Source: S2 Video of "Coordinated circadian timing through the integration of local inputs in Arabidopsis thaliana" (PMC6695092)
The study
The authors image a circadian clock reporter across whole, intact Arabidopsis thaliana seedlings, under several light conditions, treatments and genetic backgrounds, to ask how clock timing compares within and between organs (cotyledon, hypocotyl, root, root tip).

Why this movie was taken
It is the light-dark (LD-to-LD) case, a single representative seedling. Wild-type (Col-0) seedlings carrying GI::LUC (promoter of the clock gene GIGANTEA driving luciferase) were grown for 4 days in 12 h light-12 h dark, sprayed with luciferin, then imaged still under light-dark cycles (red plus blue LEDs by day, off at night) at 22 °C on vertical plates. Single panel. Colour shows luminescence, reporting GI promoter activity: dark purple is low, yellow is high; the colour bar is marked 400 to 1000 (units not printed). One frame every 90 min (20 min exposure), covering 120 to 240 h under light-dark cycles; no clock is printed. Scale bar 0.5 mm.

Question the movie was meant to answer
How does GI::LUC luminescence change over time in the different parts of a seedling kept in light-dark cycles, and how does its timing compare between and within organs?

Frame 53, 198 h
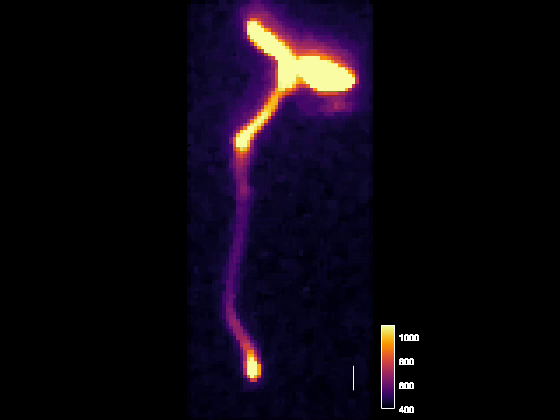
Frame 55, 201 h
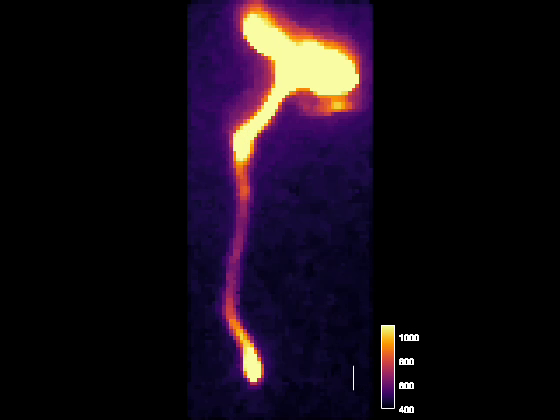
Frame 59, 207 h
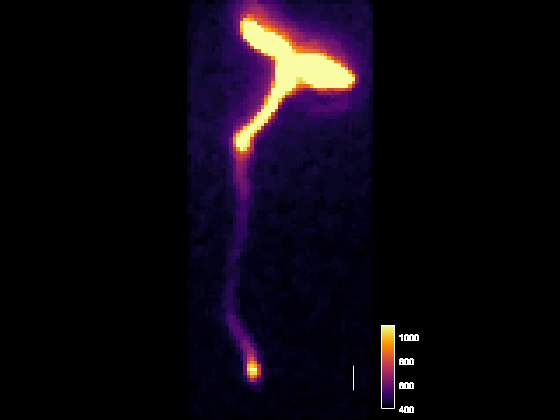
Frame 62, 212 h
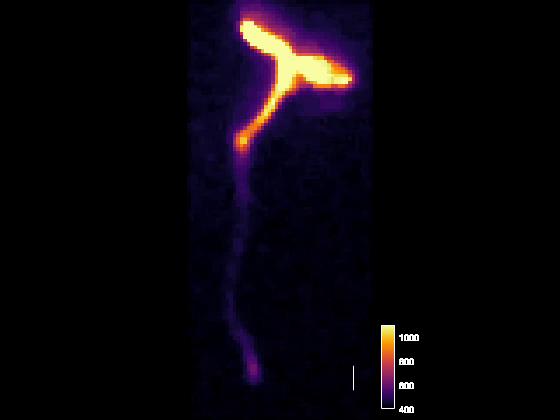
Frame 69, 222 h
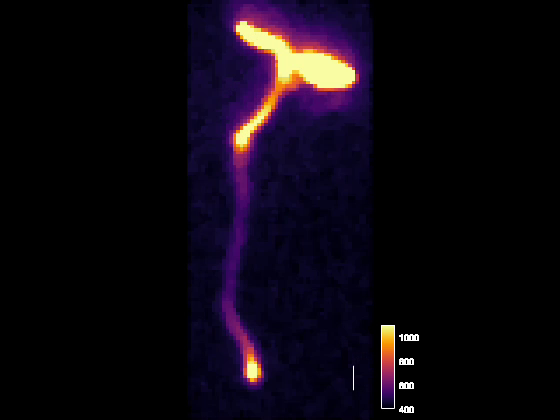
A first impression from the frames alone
Two-stage day: a post-dawn bump, a midday dip and a second rise in part of the green tissue. Seen: the middle and upper hypocotyl brighten by 194-195 h and 219 h, dim by 198 h and 222 h, and are off scale again by about 8 h after presumed dawn. The base climbs through the dip. A shoot dip about 4.5 h into the first day (124 h) suggests the same event was partly hidden by saturation earlier. Established: GI is acutely light-inducible and CCA1/LHY represses it in the morning. Inference: cells in one organ may weigh the acute light input and the clock-gated input differently, so a single phase value would hide two processes.

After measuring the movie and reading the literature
Known dawn bump of GI::LUC, graded along hypocotyl
After each lights-on, the upper stem of this one Arabidopsis seedling brightens for about 3 hours, fades for 1.5-3 hours and then rises to its evening peak, while the stem base only pauses and the root climbs; the extra morning peak in green tissue was already known for this reporter.

First, what could not be tested: no skipped dawn, unsprayed or constitutive-luciferase control, and no second light-dark movie. The pattern is seen in one seedling; its cause is inferred.

The upper hypocotyl does not climb once a day to its evening GI::LUC peak. It brightens for about 3 h after lights-on, loses light for 1.5-3 h, then rises off-scale. The fall from +3 to +4.5 h occurs on 5 of 5 days (3-20%), but only the last two are clear; earlier days are heavily clipped and day one is marginal. A stricter detector finds it on 4 of 5. By row maximum the last-day fall is 23-25%, several times the noise.

The reader said the base climbs through the dip. That is nearly right: it pauses, sometimes dropping a few percent at +4.5 h, and by +6 h is above its +3 h level on 5 of 5 days, whereas the top is below on 4 of 5. The lower root and tip rise throughout. Cotyledon evidence is weaker, and one cotyledon dips out of step.

The dip is not an imaging slip. It falls below the clipping level, the hypocotyl does not jump, and the small background step at lights-on does not fall when the tissue does. Three of three constant-condition movies lack a dawn-locked second dip, which ties the event to light transitions.

The best reading is an acute light-induced GI burst followed by the clock-gated rise. This is known. GI shoots have dawn and dusk peaks while roots show a dawn shoulder, modelled by organ differences in light input and repression; a later paper using the source study's lines reports the small post-dawn shoot peak and links it to an mRNA burst. The source paper plots a hypocotyl bump in Fig 2E without comment in the passages read. S3 Fig shows only main peaks, and the peak-calling rules remove a morning one.

What is left is position within one hypocotyl. On the last day the bump is largest in the upper half; the day before it is not, where the top is clipped. Whether cells weigh light and clock inputs differently is untested: an earlier afternoon rise, a smaller burst or slower decay at the base would look alike. Unclipped data from the 26-35 organs behind Fig 2E would settle whether it is general.

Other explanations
1. Delayed fluorescence or apparatus afterglow, about 8% as main cause. For: 16-18 unit background step at lights-on; the bump is in green tissue. Against: background stays flat then rises while the hypocotyl falls 80-160 units; the hypocotyl rises over two frames. Minor share not excluded; no unsprayed control.

2. Light changing luciferase output (ATP, pH, luciferin) rather than transcription, about 8%. For: no constitutive reporter. Against: published GI mRNA burst; the root has no consistent dip.

3. Cotyledon movement, shading or scattered light, about 4%. For: cotyledons move and the right one brightens at +6 h. Against: more glow should fill the upper dip; centroids move smoothly.

4. Noise, compression or scaling, under 1%. Against: repeats at one phase, exceeds noise, lower root rises in the same frames.

5. Gradient only apparent, from clipping, about 15%. For: bump size above baseline is not graded on day 4, where the top is clipped. Against: on the last day most rows have few clipped pixels (0-28%) and the ordering is clear; rows 128-145 are unclipped and rise by row maximum.

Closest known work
Nearest: PMC8559795 (2021; opened in passages). Same lines as the source study: Col-0 and prr7-3 GI::LUC shoots show a small LUC peak shortly after dawn in LD; cites Bordage 2016 and a post-dawn GI mRNA burst (Locke 2005). Differs: mature shoots as a whole, no position within the hypocotyl.

PMC5006879 (Bordage 2016; opened in passages): roots show a shoulder at dawn and a peak at dusk, shoots discrete GI peaks at both; modelled by different light inputs and CCA1/LHY repression. Same phenomenon and class of explanation; whole organs of mature plants.

PMC6695092 (source; opened): plots the hypocotyl bump in Fig 2E without discussing it.

Locke 2005 (tried as PMC1681447; not in the open collection). PMC5988422 (2018; abstract only): constant conditions.

Left as new: only the sub-organ position of the dip, in one seedling.

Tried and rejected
- Local side-background traces gave spurious midday falls on clipped early days; replaced by far-background measures.
- Off-scale area for cotyledons is confounded by movement; weak support only.
- The automatic dip detector also flags the ordinary daily trough in every movie; in S1 and S5 those troughs drift later or damp, unlike the fixed +4.5 h second dip.
- My first claim that the base climbs with no fade was too strong: cross-section means show a pause.
- Bump size above a straight baseline gives a top-to-base gradient on the last day but not the day before, where the top is clipped.
- First script failed on a missing library.

